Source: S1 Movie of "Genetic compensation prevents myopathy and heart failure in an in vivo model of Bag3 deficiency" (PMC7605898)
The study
Human BAG3 mutations are linked to heart and skeletal muscle disease. The authors made a zebrafish line with a 19-nucleotide CRISPR/Cas9 deletion in bag3, and examine heart and skeletal muscle structure and function in embryos with two, one or no normal copies of the gene, with or without morpholino injection.

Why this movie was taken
It is part of the touch-evoked assay, a test of motility. Embryos at 72 hours post fertilization are touched with a needle tip and their response is watched. The caption names bag3+/+ (wild-type) and bag3+/- (heterozygous) embryos and mentions no injection. It is a single transmitted-light view of many embryos in one dish, with no fluorescent marker; the dark rod is the needle. Nothing in the frames shows which embryo has which genotype. The paper says such movies last 10-30 s; frame interval and scale are not given.

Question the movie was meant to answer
How do embryos of these genotypes behave when touched by the needle?

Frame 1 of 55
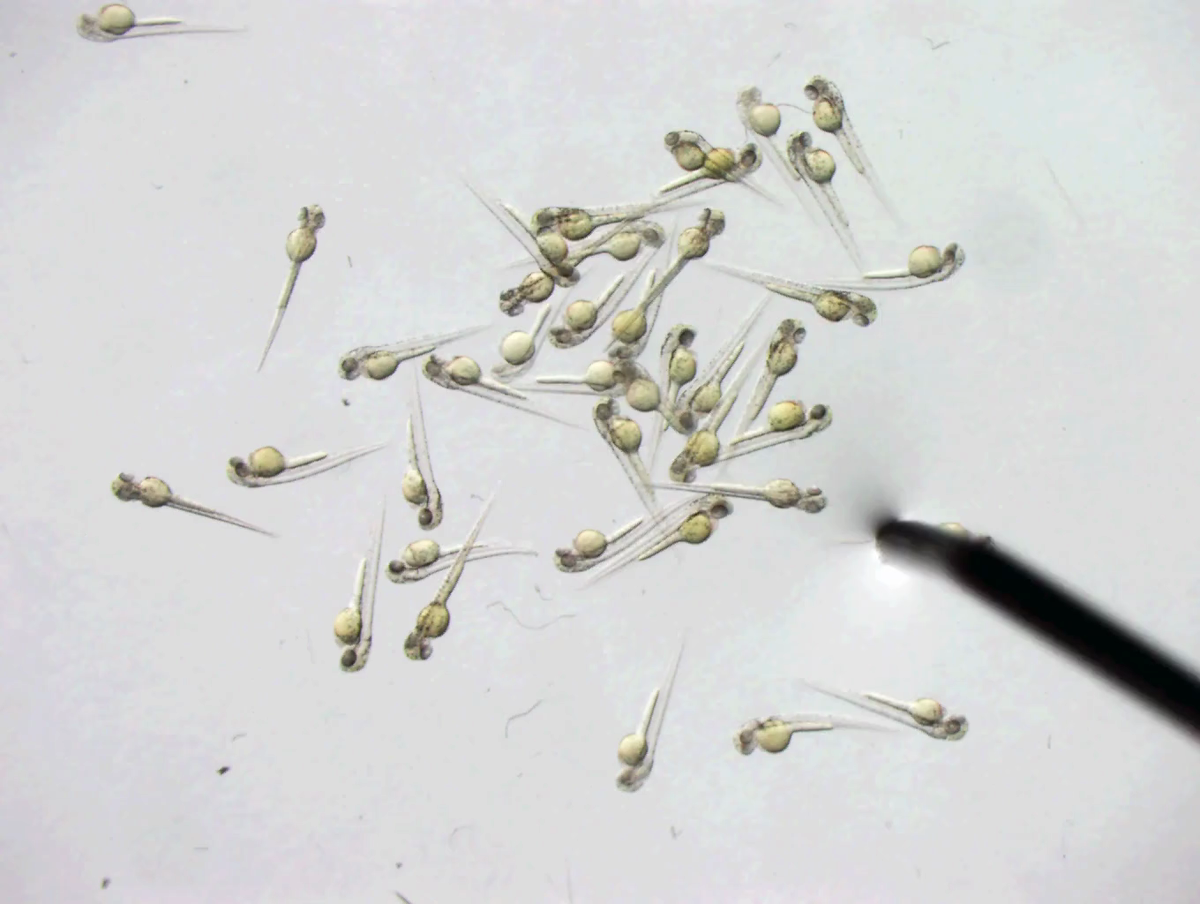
These 40 or so zebrafish embryos carry a complete touch-to-movement circuit. In zebrafish generally, skin touch excites trigeminal neurons in the head or Rohon-Beard neurons in the trunk. Head touch drives hindbrain reticulospinal cells, including the Mauthner cell; trunk touch can trigger the bend through commissural neurons inside the spinal cord, even after the cord is cut from the hindbrain in younger embryos (PMC4904276). Motor neurons then fire on one side while the other is inhibited, so the trunk muscle bends the body into a C within tens of milliseconds, and alternating tail beats carry the fish away. The last link is where bag3 could matter: BAG3 binds Hsc70 and HSPB8 and helps remove damaged filamin C at the Z-disc, a clearance route that muscle tension induces (PMC6078408). The touch therefore tests whether embryos with one working copy still produce force, though a failure could also arise in sensory or neural steps.

At this moment the embryos appear to be at rest. Their trunks are straight and sharply outlined, with none caught in a C-bend, and most lie on their sides, as is common before the swim bladder inflates. They still carry round yolks with extensions, and no gross body curvature stands out. The needle already overlies one isolated embryo, whose yolk and head show beside the shaft; contact cannot be confirmed, and one frame cannot establish stillness.

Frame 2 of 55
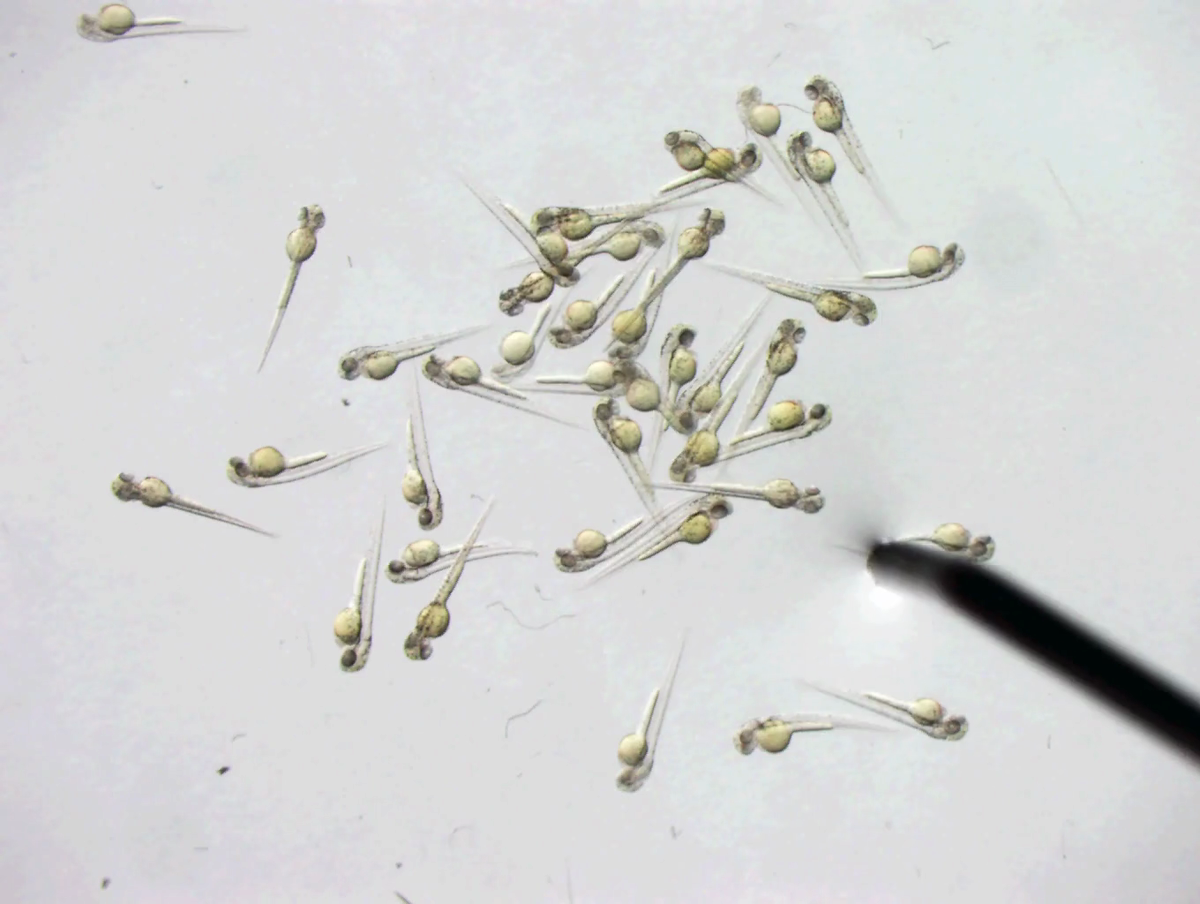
The embryo under the needle has not launched an escape. The needle has slid aside to uncover its head and yolk, which stay in place with no C-bend. Its fine tail end, projecting past the needle tip, now slants slightly differently, most simply because the needle is nudging it or the water surface dimpled around the needle is distorting the view. An active muscle twitch is less likely, since the head and yolk would probably recoil too.

The needle lies over the trunk and tail, skin that Rohon-Beard neurons generally serve at this age, but firm contact is still unproven. This stillness therefore cannot yet be read as weak muscle or failed sensation: the stimulus may simply not have reached threshold.

The other embryos keep their positions and straight trunks across both frames, which supports the earlier impression of rest. The needle's movement has evidently not startled them through water motion or vibration.

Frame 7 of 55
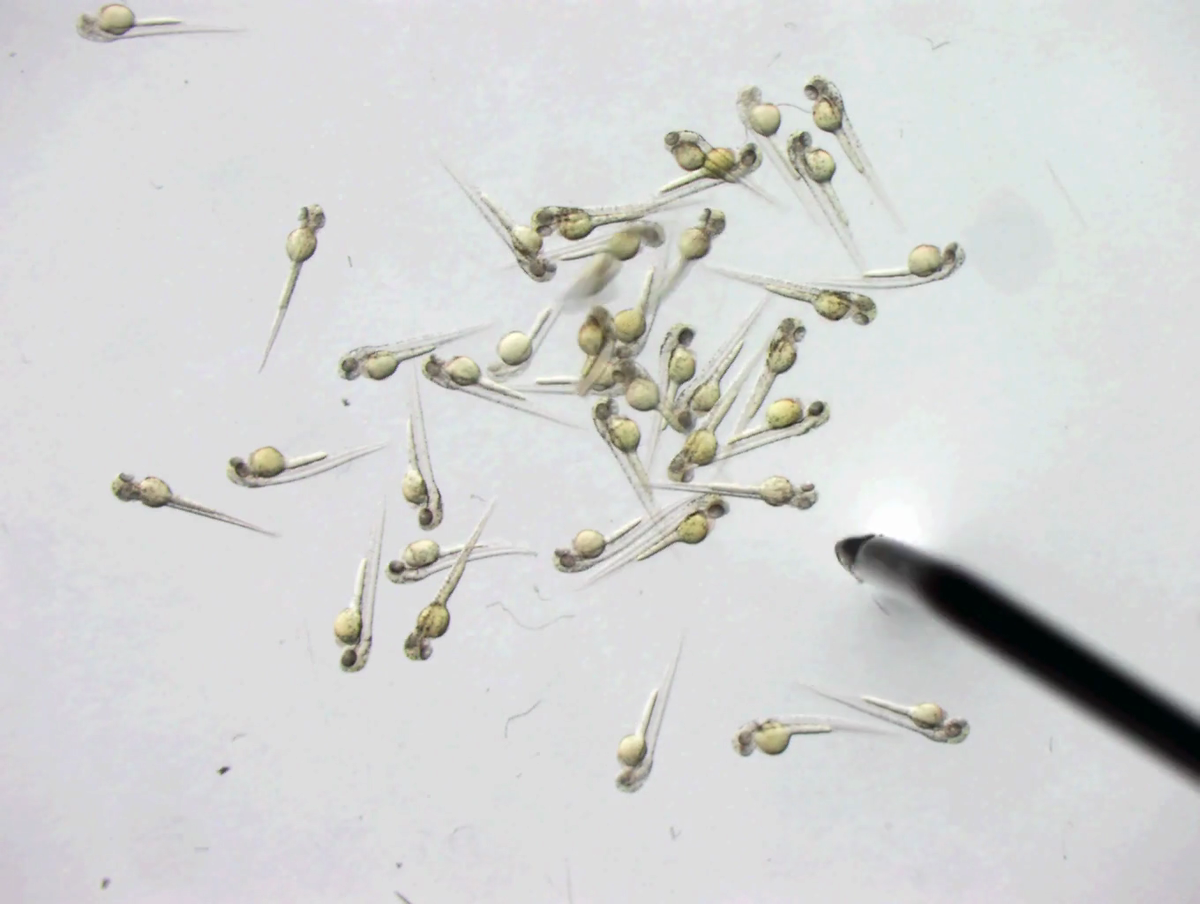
The isolated embryo has now swum away from the needle, so its earlier stillness was not paralysis. It stayed beside the shaft as the tip was worked repeatedly over its tail, then was gone by the next frame, leaving empty space. An absence that sudden fits a touch-evoked escape: Rohon-Beard input to the tail skin probably drove the hindbrain and spinal circuit, and trunk muscle contracted fast enough to carry it out of view. The initial bend fell between frames, and its destination is not visible, so the strength and duration of the swim cannot be judged.

Shortly before, embryos inside the cluster began moving without needle contact. One bent into a curve and blurred, a neighbour shifted to a new spot, and more blur followed beside them. Spontaneous swimming followed by collisions is probable, though vibration from the needle could have started it, which weakens my earlier claim that needle movement did not startle them. Most others stayed still.

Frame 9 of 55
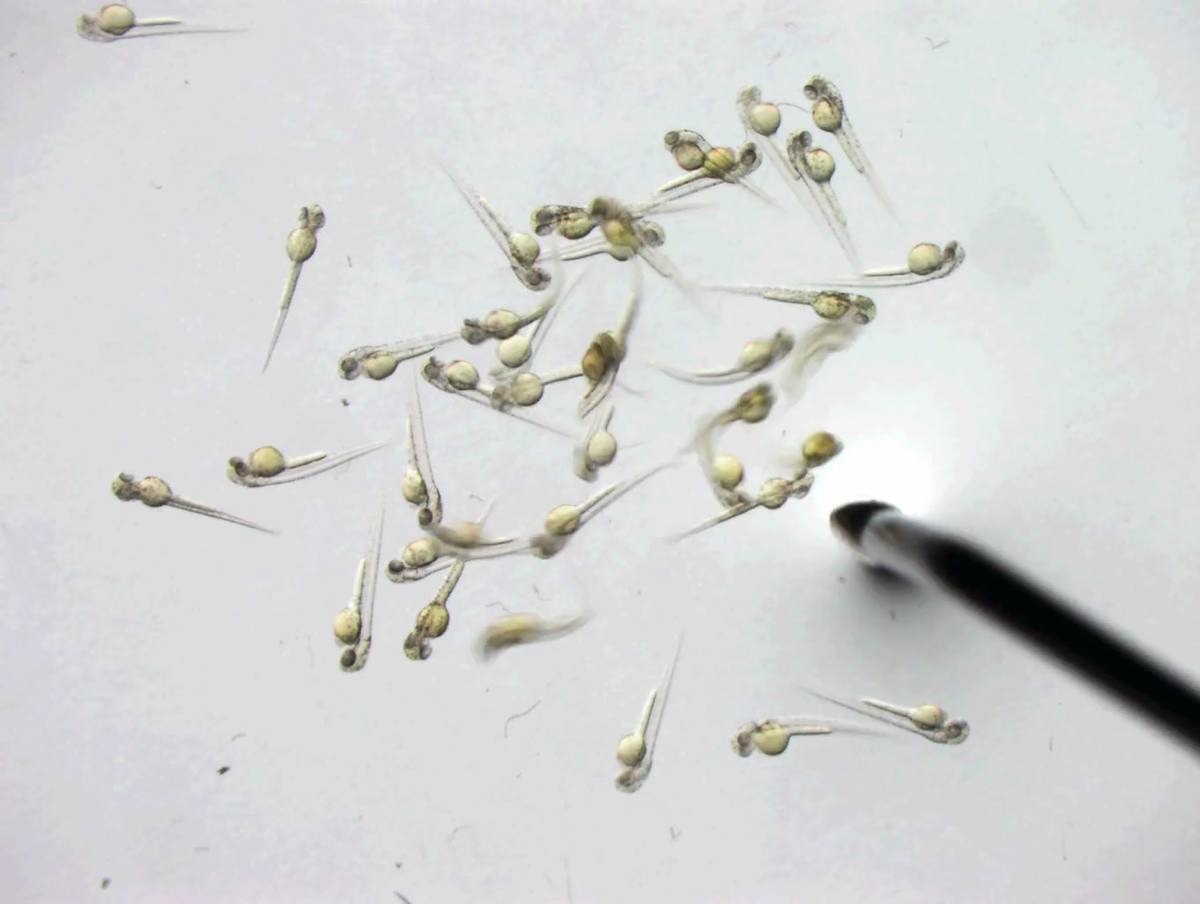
Swimming is now spreading outward through the cluster, possibly because moving embryos become a touch stimulus for their neighbours. The first movers were near the centre. About seven embryos lower in the group then lost their places together, some roughly a body length from the earlier movers. About six more have followed by this frame, so the side facing the needle has broken up, with swimmers bent, blurred or shifted. So many new swimmers per frame means a chain of contacts is plausible but cannot be traced. One blurred body beyond the cluster's lower edge has a waving tail, as expected when motor neurons drive left and right trunk muscle alternately.

The needle tip stays in open water, and the two isolated embryos closest to its shaft remain still, as do the other outlying embryos. This favours body contact or local water jets over the general needle vibration I raised earlier, though needle-made flow could still have helped.

Some resting embryos overlapped by arrivals have not moved, so any contact may have been too weak to trigger them. Many trunks clearly generate propulsive force, but genotype cannot be assigned to mover or non-mover.

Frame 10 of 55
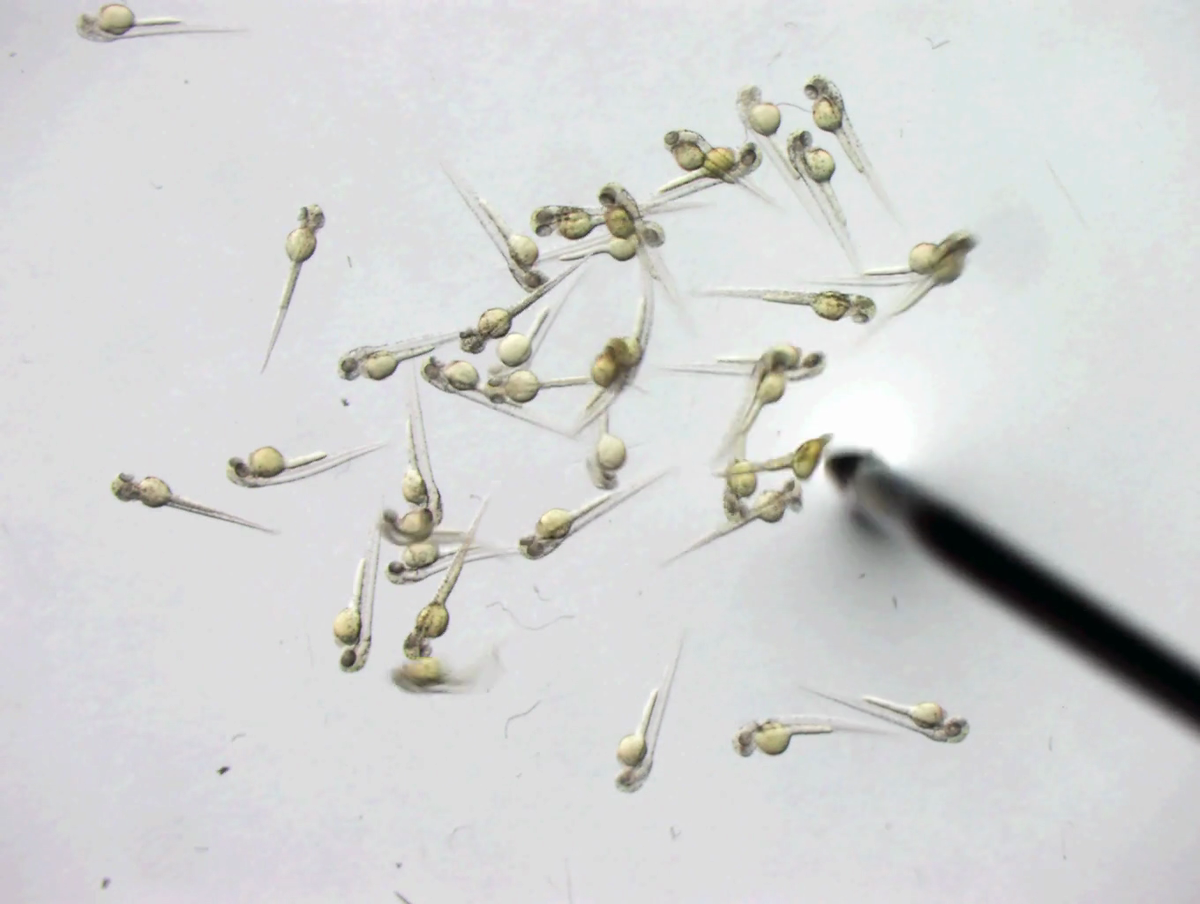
The swimming wave is now subsiding as individual bouts end. Several embryos that were bent or blurred near the centre and on the needle side have become sharp, with trunks straightened, so their motor neurons have probably stopped the alternating drive and their muscle has relaxed. At about this age, zebrafish typically swim in short bursts rather than continuously, so stopping need not mean fatigue or fibre failure.

A few are still active: the swimmer beneath the cluster has moved less than about a body length with its tail still blurred, and another embryo, probably the one blurred nearest the upper needle side, has arrived against a resting neighbour. That neighbour holds its place, so contact does not always pass the response on, which limits the spread I proposed.

The needle has approached a freshly settled embryo's head, where trigeminal endings sense touch. Its head looks pointed, probably through refraction at the dimpled water surface, and no escape has begun.

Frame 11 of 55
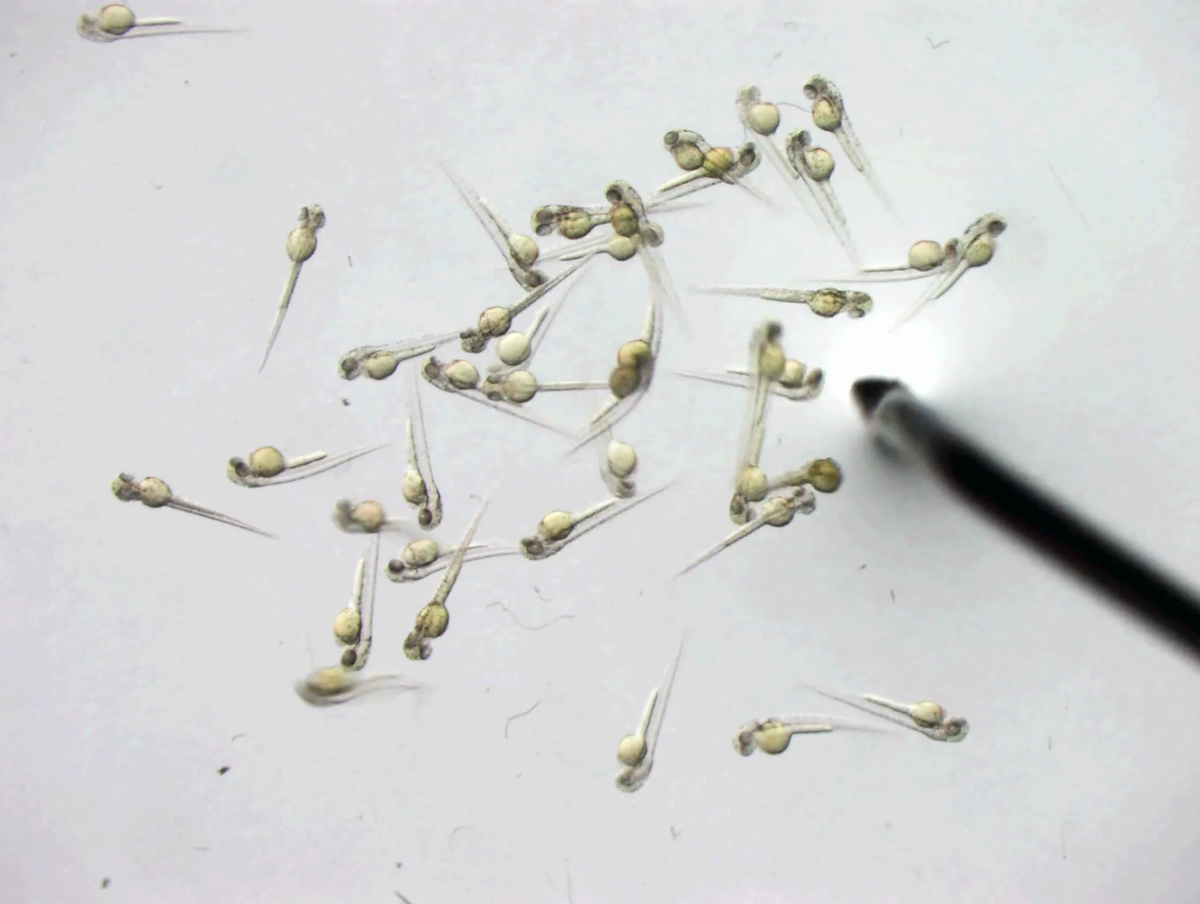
Swimming has now narrowed to a few embryos, each ending its bout at its own time. The swimmer beneath the cluster travels head first past a resting pair by less than a body length, its tail still blurred, so left-right motor drive and trunk muscle are still producing thrust. A second embryo just above moves a shorter way off a resting neighbour, which stays put. The embryo that reached its neighbour on the upper needle side is now sharp and straight, consistent with its bout ending.

The embryo approached at the head has not escaped. As the needle withdraws, its pointed outline becomes rounded, which supports refraction, though the body may also have rolled. Near the needle's new position, another embryo slides forward along its own axis with its trunk straight, and the one it overlaps shifts slightly. This is probably a glide or brief swim, but needle-driven flow could contribute. Without confirmed contact, none of this separates genotypes.

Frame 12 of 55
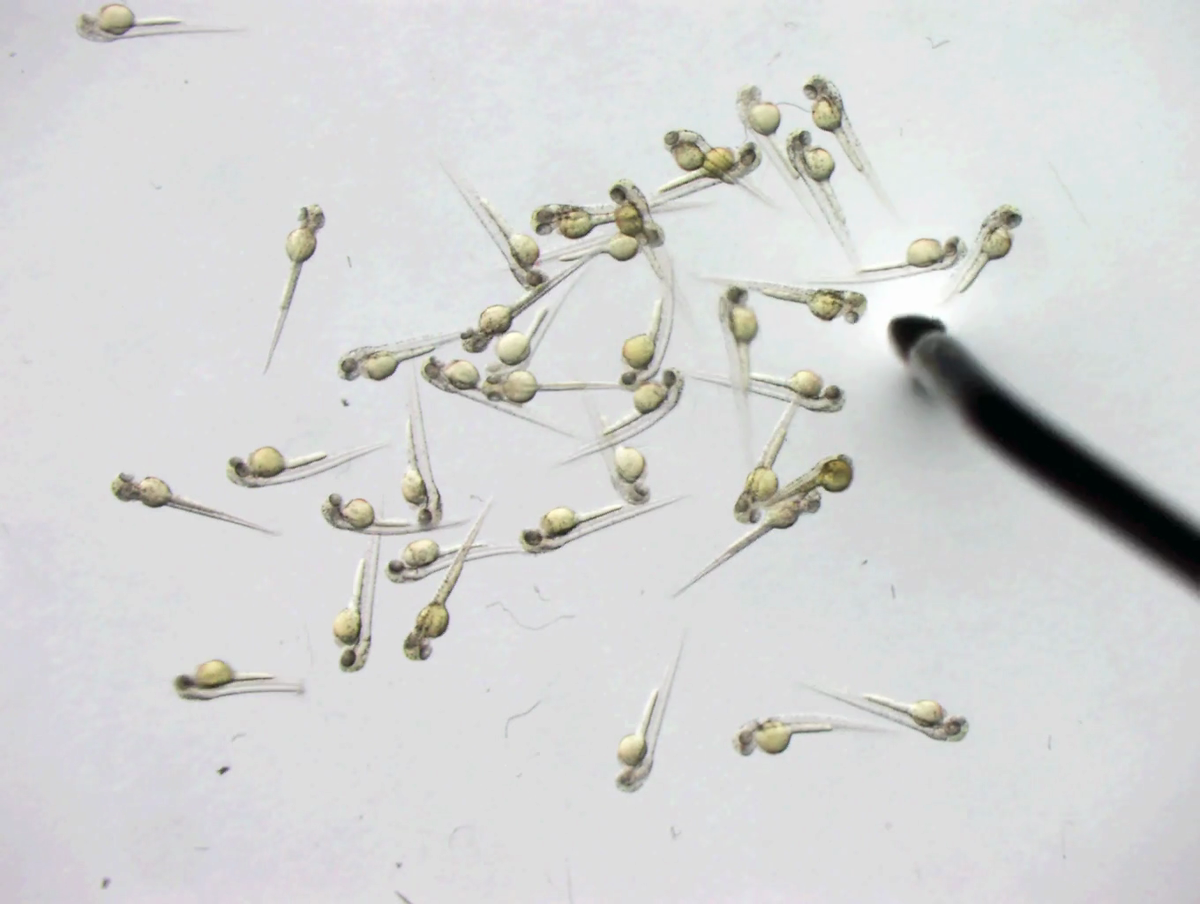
The last swimmers are ending their bouts, so the network is returning to rest with no new escape. The swimmer beneath the cluster has travelled up to about one body length head first and is now nearly sharp with its tail straight: its alternating motor drive has probably stopped, leaving at most a glide, which water drag ends quickly in animals this small. The embryo just above it has also become sharp, almost in place.

On the needle side, several straight-bodied embryos shift by up to about a tenth of a body length, mostly the same way as the retreating needle, while distant ones and two near the needle barely move. Movement without bending points to passive transport by uneven, needle-driven water, not muscle activity. Two embryos do not fit simple drift. The one that slid forward earlier has turned and moved head first off its neighbour, against this drift, which favours its own swimming or glide, although a local eddy remains possible. Near the centre, an embryo lying across another slides about a fifth of a body length sideways off it, unblurred, so settling off its neighbour is more likely than swimming. The flow strong enough to move bodies has triggered no evident escape, weakening water jets as the cause of the earlier wave.

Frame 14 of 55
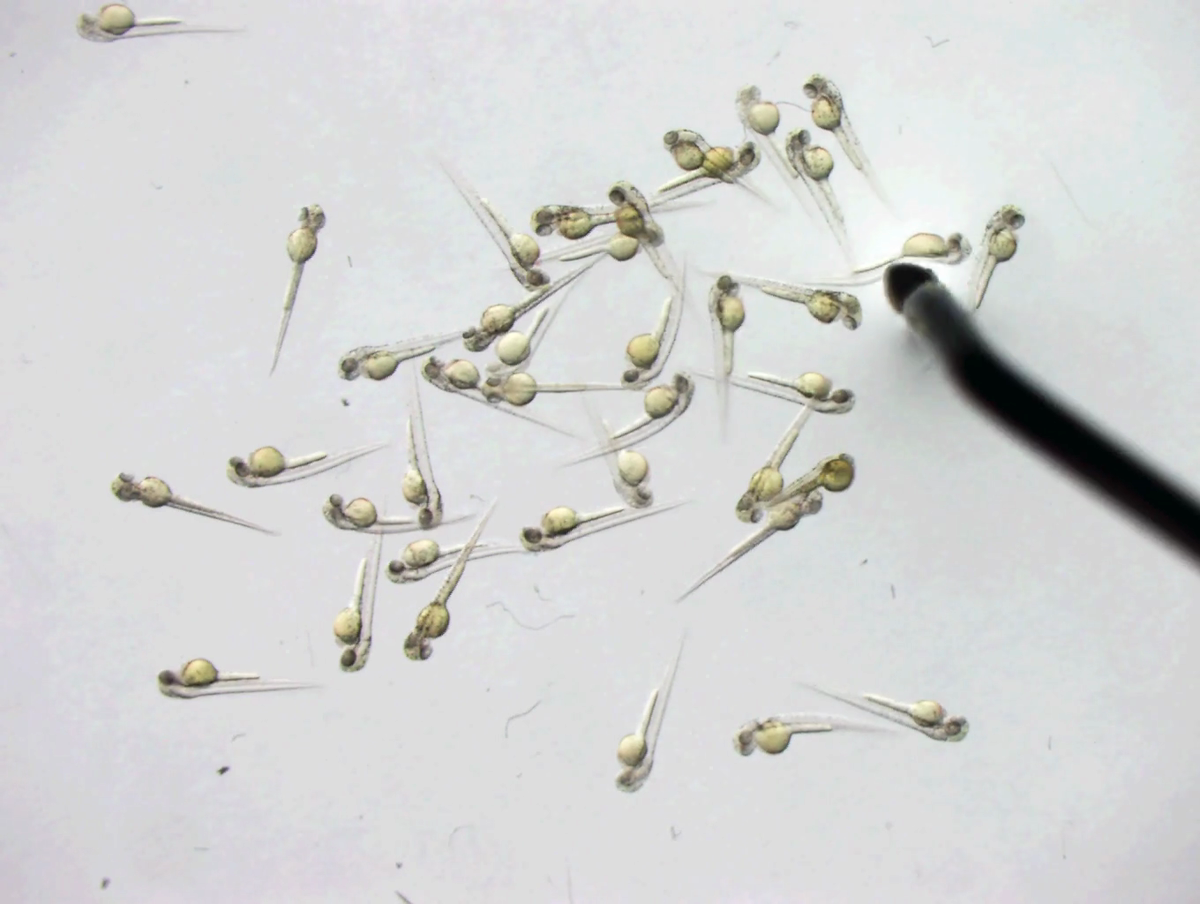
The needle has now been brought to the tail of an embryo at the needle-side edge, where Rohon-Beard endings would sense touch, but no escape has followed. Its head stays in place and no C-bend forms. The yolk looks flattened and the tail slightly bowed beside the tip, most likely from refraction at the dimpled water surface. Contact is again unproven, so this is not yet a failed response, and a reaction could still follow.

The swimmer beneath the cluster slides head first only about a tenth of a body length more, then stops with its tail sharp and straight. This supports the earlier reading of a final glide: motor drive has ended and drag is stopping the body.

Several straight-bodied embryos near the needle shift or turn slightly, some in different directions, which suits eddies stirred by the needle better than one uniform current. Distant embryos remain still, so the resting network shows no new spread of swimming.

